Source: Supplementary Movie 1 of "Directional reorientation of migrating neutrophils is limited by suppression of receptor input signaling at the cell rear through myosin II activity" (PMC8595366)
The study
The authors use light to switch on a receptor at a chosen spot on neutrophil-like HL60 cells migrating in straight microfluidic channels (6 µm wide, 3 µm high), and test how front-rear polarity affects the response to receptor input.

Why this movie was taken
It is an example of the persistent stimulation assay in one cell, with no drug named. The cell expresses parapinopsin, a light-sensitive Gαi-coupled receptor, and a red/far-red Cdc42 FRET sensor. Left: registered sensor fluorescence (grey). Right: computed Cdc42 activity (FRET ratio; blue low, yellow high, scale 0.94 to 1.14). The cell migrates undisturbed for 60 s; then 407 nm pulses (10 ms, spot about 1 µm) are given every 3 s until the end, aimed at the original rear, defined by the direction of movement before stimulation. The magenta circle marks the stimulated spot. Images every 3 s; printed clock from -60 to 177 s, stimulation starting at about 0. Scale bar 25 µm.

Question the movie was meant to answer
What, if anything, happens to Cdc42 activity, cell shape and movement when the receptor is repeatedly activated at the cell rear?

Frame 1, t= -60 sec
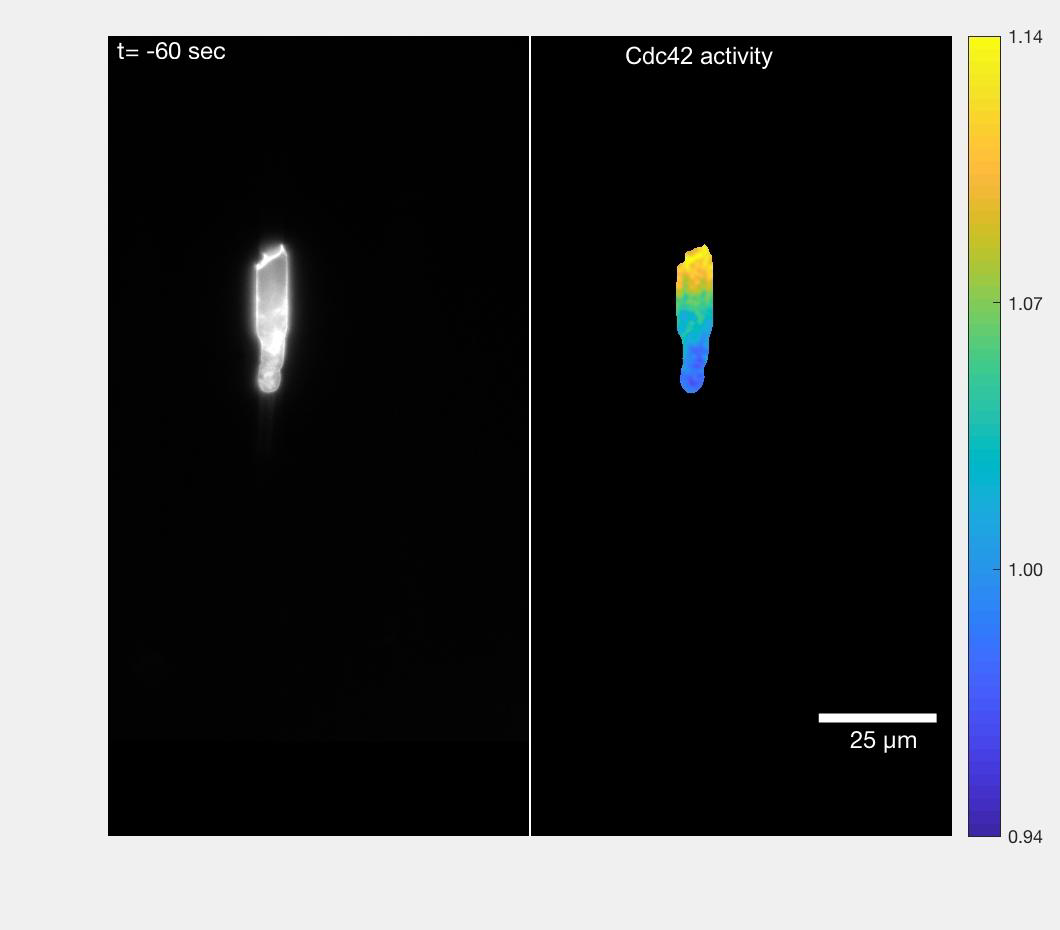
This neutrophil-like cell is already strongly polarized before any light input, with Cdc42 activity graded along its length. The FRET ratio falls from about 1.13 at one end to about 0.98 at the other. The high-Cdc42 end is broad, fills the channel and has a ragged, sensor-rich edge, as expected of a protruding front. The low-Cdc42 end narrows to a rounded knob resembling a uropod, the contractile tail. One frame cannot show movement, so the direction of travel is inferred from this asymmetry. The channel confines the cell to a rod about 30 µm long, making polarity essentially a one-dimensional choice between two ends.

In neutrophils generally, Gαi-coupled receptors release Gβγ, which helps activate Cdc42 and Rac. These drive branched actin assembly at the front, while RhoA and myosin II contract the rear. Each module reinforces itself and restrains the other, so a cell can keep its polarity without an external gradient.

Parapinopsin lets the experimenters deliver receptor input at the tail, where Cdc42 is lowest. The test is whether the rear can respond by raising Cdc42 and protruding, perhaps reversing the cell, or whether established polarity blocks or delays that signal. The coming minute provides the unstimulated baseline.

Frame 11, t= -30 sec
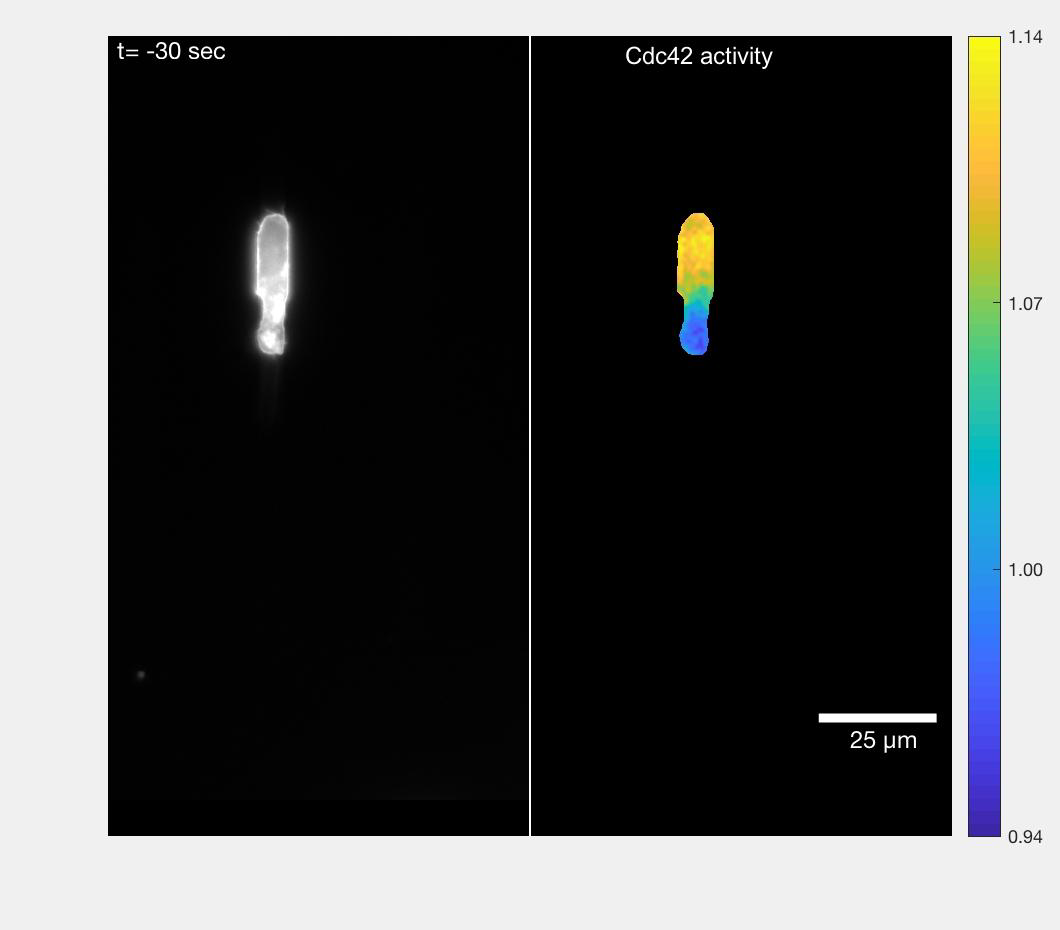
The cell travels with its high-Cdc42 end leading, which confirms the inferred front and makes the narrow knob the rear to be stimulated. Over 30 s the front advances about 7 µm and the rear about 8 µm, so body length stays near 30 µm: protrusion and tail retraction are closely balanced. Advance is faster in the first half, roughly 0.3 µm/s, then slows as the ragged leading edge becomes a smooth dome.

Even so, active Cdc42 spreads backward, from the front third to about the front half, ending in a steep drop at the neck; the knob stays near 0.98. Cdc42 activity therefore does not simply track instantaneous speed here. The spread could reflect wider activation or diffusion of active Cdc42 from the front, while the pinched, low-Cdc42 tail fits a myosin-contracted rear, though neither actin nor myosin is imaged. Because no light has been given, these fluctuations are spontaneous, and later responses must be judged against them.

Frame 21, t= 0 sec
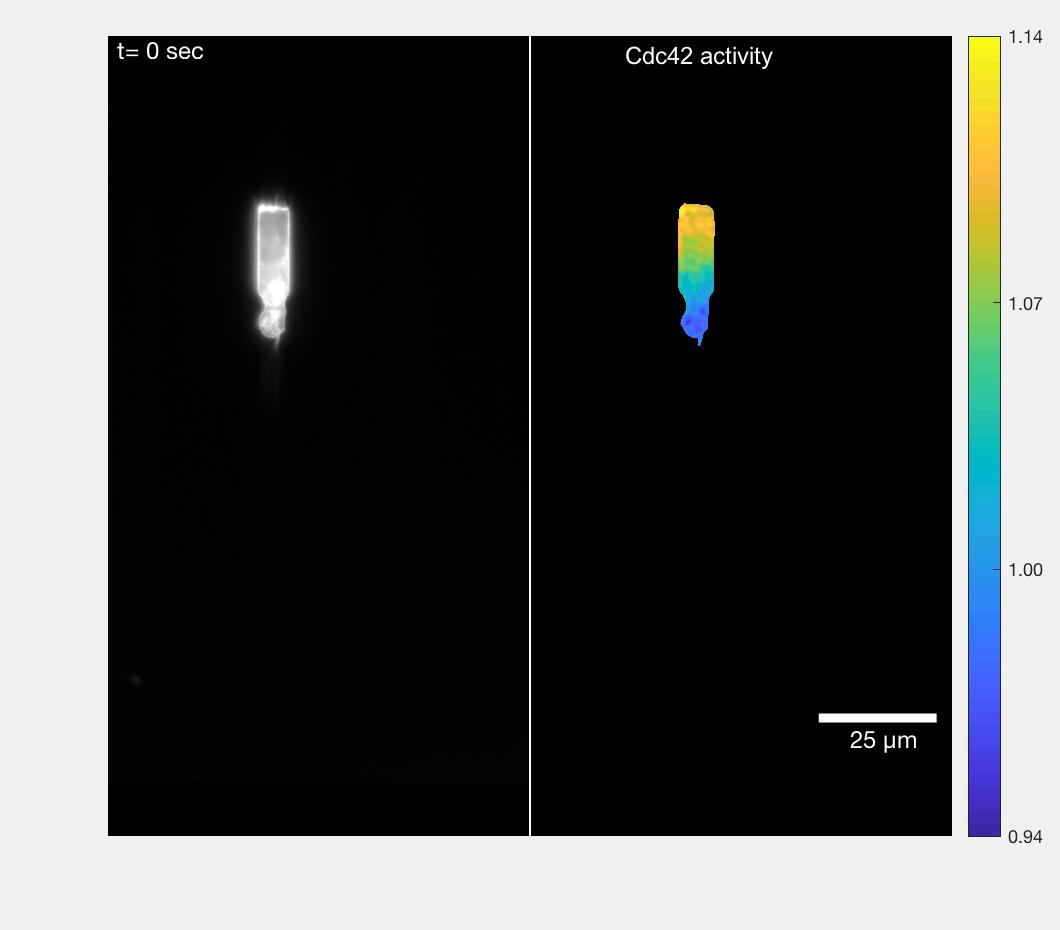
The cell keeps its original polarity to the end of the baseline but migrates much more slowly. Over 30 s its front advances only about 2 µm, against about 7 µm before, and its rear about 3.5 µm, so the body shortens slightly. The rear pulls in first while the front is nearly stalled; the front then creeps forward, and its dome flattens into a sensor-rich edge spanning the channel. This probably marks renewed protrusion, with actin pushing across the whole width, though extra membrane there could also brighten the rim.

The backward spread of active Cdc42 has reversed. After some fluctuation, high activity occupies only about the front third, grading through the mid-body to the low-Cdc42 knob. The knob has rounded up behind a tight neck and trails a thin strand, probably a membrane tether or retraction fibre left at an adhesion. No stimulation spot is visible yet, so these changes are best treated as spontaneous: the rear is about to receive input while still low in Cdc42 and retracting.

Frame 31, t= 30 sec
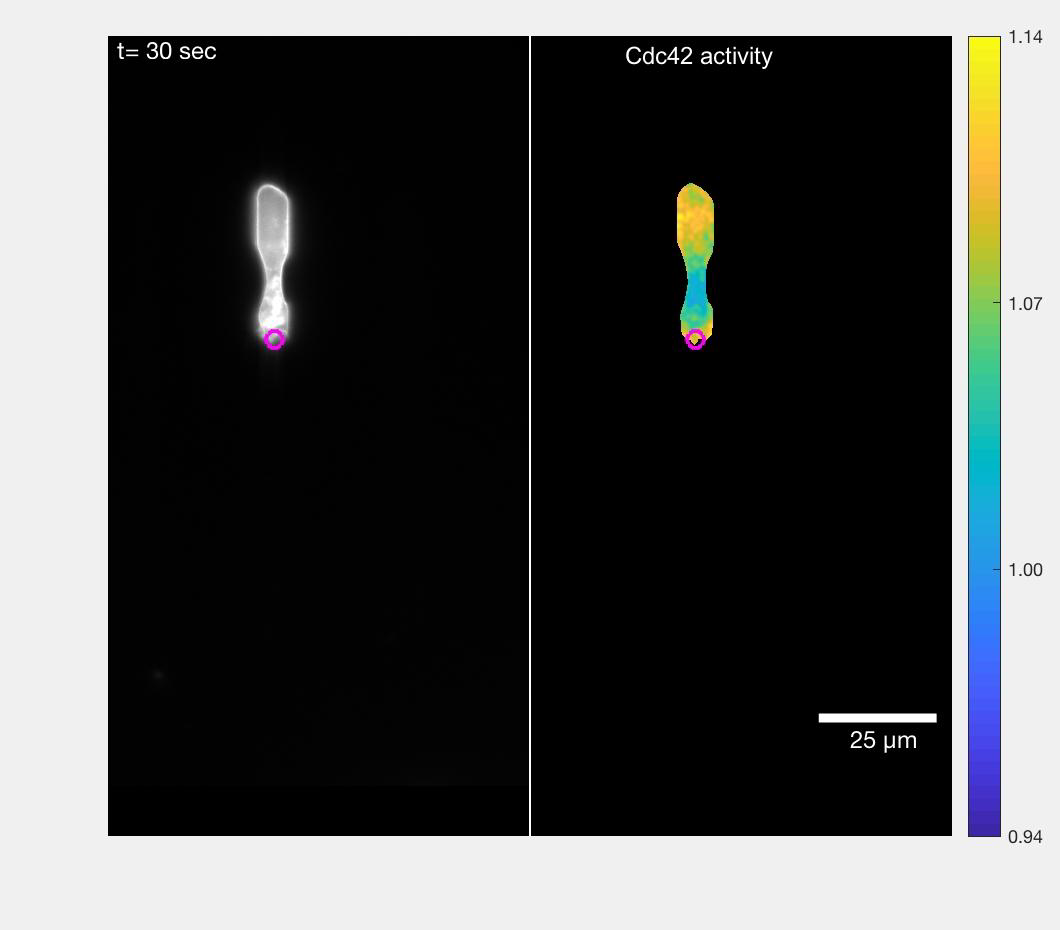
The rear has begun to raise Cdc42 and protrude during the pulses, and the cell now has two competing high-Cdc42 ends. At first the old polarity holds: through about 9 s of pulses the tail stays near 0.98 and keeps retracting. By 15 s retraction has stopped and the ratio at the spot is about 1.03; it reaches about 1.07 by 21 s and 1.10 by 24 s, highest at the spot and then spanning the tip. The tail turns outward, extending roughly 3.5 µm by 30 s.

This is slower than the sensor need be: in another cell of this study pulsed at its middle, the ratio there rises from the first pulses. In related work a retracting edge resists receptor input, with ROCK contributing [PMC10150694]. RhoA-myosin restraint therefore probably delays this rear, though neither is imaged.

The original front advances about 4 µm, then stalls from about 21-24 s. It loses its sensor-rich rim, and its very tip dips in activity, perhaps through competition for shared components or membrane tension. Pulled between two ends, the cell lengthens to about 34 µm, and its low-Cdc42 middle (about 1.02) thins into a waist. Reversal is not yet settled.

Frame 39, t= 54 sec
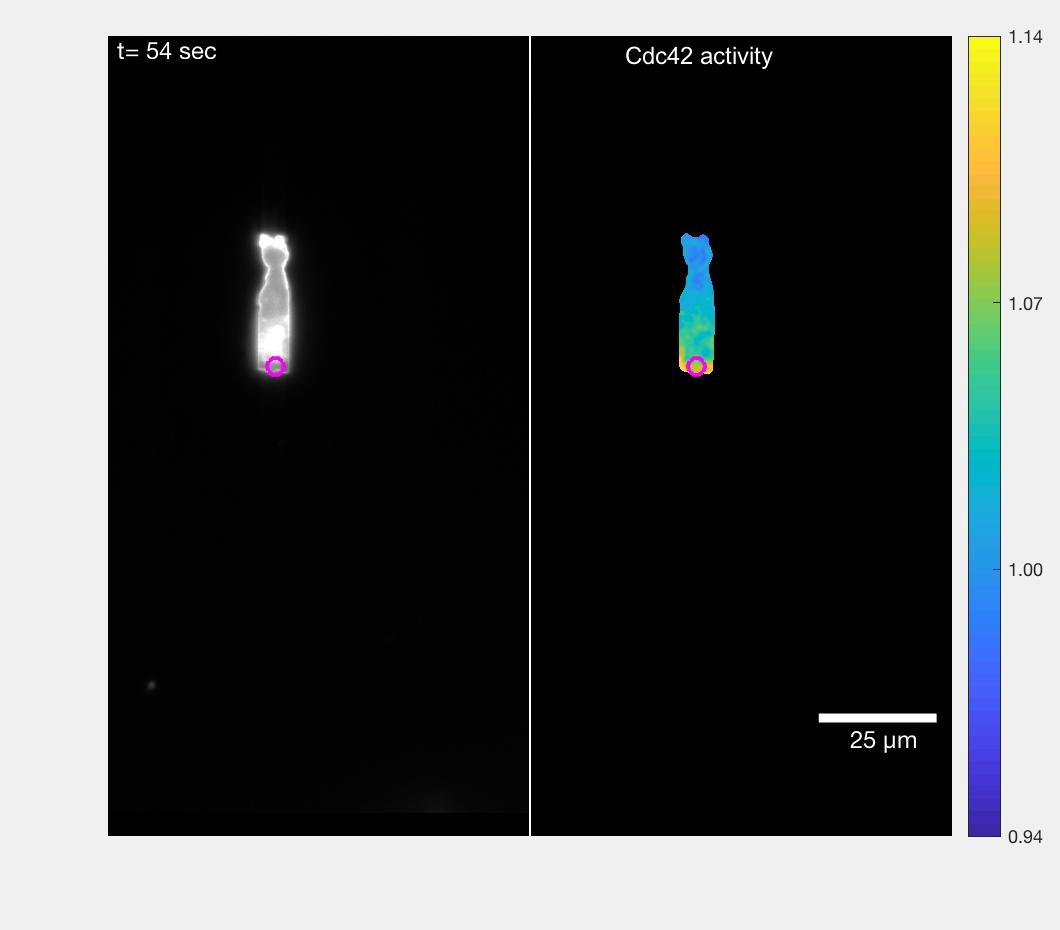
The cell has now reversed polarity: the stimulated rear leads, and the original front has become a retracting tail. The order matters. At 33 s the old front still holds a ratio near 1.10, but by 39 s it has fallen to about 1.06, having retreated only about 1 µm. As activity drops to about 1.01 by 51 s, retraction accelerates to roughly 0.7 µm/s, so loss of Cdc42 activity precedes most of the collapse.

The new front pushes out at nearly 0.3 µm/s, about 6.5 µm in all, and squares off to fill the channel. Its Cdc42 stays high (about 1.10) mainly at the tip. The old end pulls in about 10 µm, shortening the cell to about 31 µm. The waist widens only modestly and stays at nearly the same place in the channel, while the old front is drawn up to it; the waist thus becomes the neck of the new tail. Behind that neck the old front crumples into sensor-rich lobes, probably folded membrane. A contractile band could hold such a waist, but myosin is not imaged.

The old front loses activity as the cell reaches its greatest length, about 35 µm at 36-39 s. In HL60 cells with split fronts, stretching correlates with falling front Cdc42 [PMC10150694], so tension is a plausible cause of this distant shutdown; competition for limiting components could contribute.

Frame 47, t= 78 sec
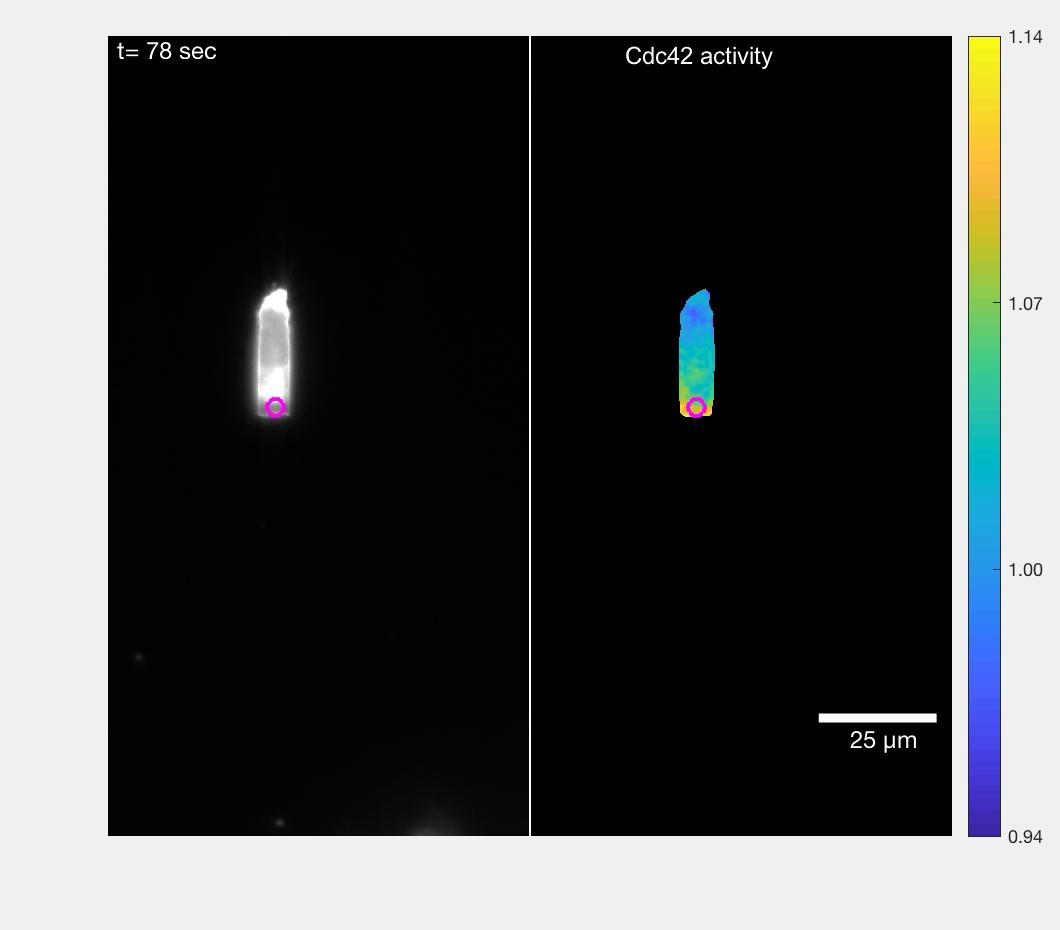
The reversed cell has settled into steady migration, with protrusion and retraction coordinated again. The new front advances about 9 µm in 24 s, roughly 0.4 µm/s, faster than while it was competing with the old front. The new tail first continues its quick collapse, shortening the cell to about 27 µm by 63 s. Its retraction then slows to about the front's speed, so length holds nearly constant.

The tail's ragged lobes and neck are drawn into a compact, tapered end, consistent with actomyosin contraction gathering up the old front's excess membrane. Cdc42 activity remains about 1.00 there, with no sign of the old front recovering, and grades up through the mid-body to about 1.10 at the leading edge. This high activity spans the full width, wider than the 1 µm spot, suggesting that the signal spreads or amplifies beyond the activated receptors. Because the pulses follow this end, the movie cannot tell whether the new polarity would sustain itself without light.

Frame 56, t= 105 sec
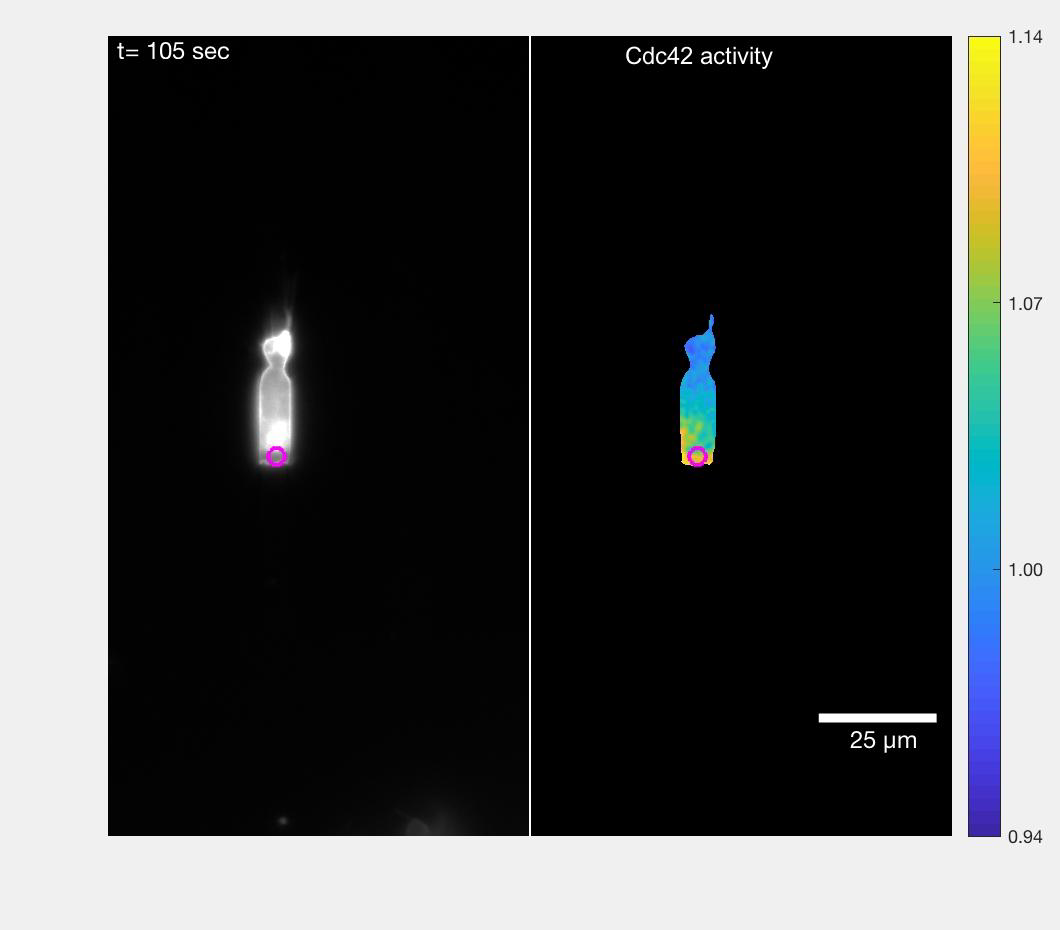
The cell keeps migrating steadily in its new direction, and the old front now takes on the form of a mature rear. The leading edge advances about 10 µm in 27 s, close to 0.4 µm/s as before, and the main tail body keeps pace, so length stays near 27 µm apart from a trailing strand.

A shallow waist appears by 84 s and tightens to about half the body width, leaving a sensor-rich knob much like the original uropod. The knob trails a thin strand, probably a tether or retraction fibre still attached to the channel. Myosin contraction behind the cell body would explain the neck, though myosin is not imaged.

The Cdc42 gradient steepens slightly, mainly at the rear: the knob falls from about 1.00 to 0.99-1.00 while the leading edge holds near 1.10. At 102-105 s high activity also reaches some 7 µm back along one flank, against about 3 µm at 96-99 s. This could reflect spreading active Cdc42 or amplification at the front, but it has lasted only two frames and may be a fluctuation. The former front has thus become a rear in both shape and signalling, rather than a briefly silenced front.

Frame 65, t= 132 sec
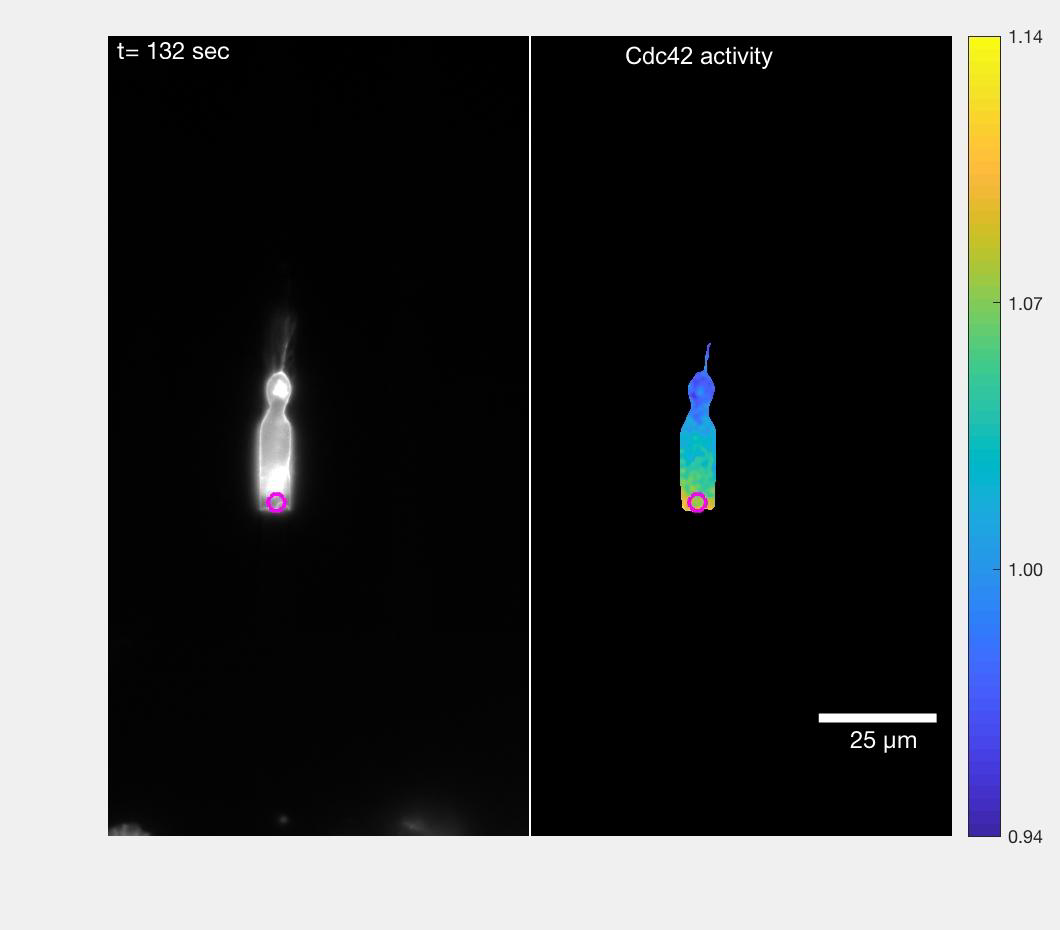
The cell sustains its reversed polarity, and its new rear now closely matches the original uropod. The leading edge advances nearly 10 µm in 27 s, about 0.36 µm/s, and the neck moves at nearly the same pace, so the main body holds its length. The knob's back end covers only about 8 µm, so the knob lengthens by about 1 µm and becomes less lopsided. It is probably stretched between the advancing body and the trailing strands, which still seem anchored to the channel; continued squeezing at the neck would also fit.

Cdc42 activity in the knob eases down to about 0.98, the level of the original rear before stimulation. The front stays near 1.10 at its edge, but the flank patch has drawn back to about 2 µm by 108 s, and the active zone behind the edge re-expands only briefly, around 120 and 126 s. Some of this flicker is shared with the mid-body in the same frames, so part may be measurement-wide; the rest would reflect the front's own dynamics under receptor input repeated every 3 s. Overall direction remains stable throughout.

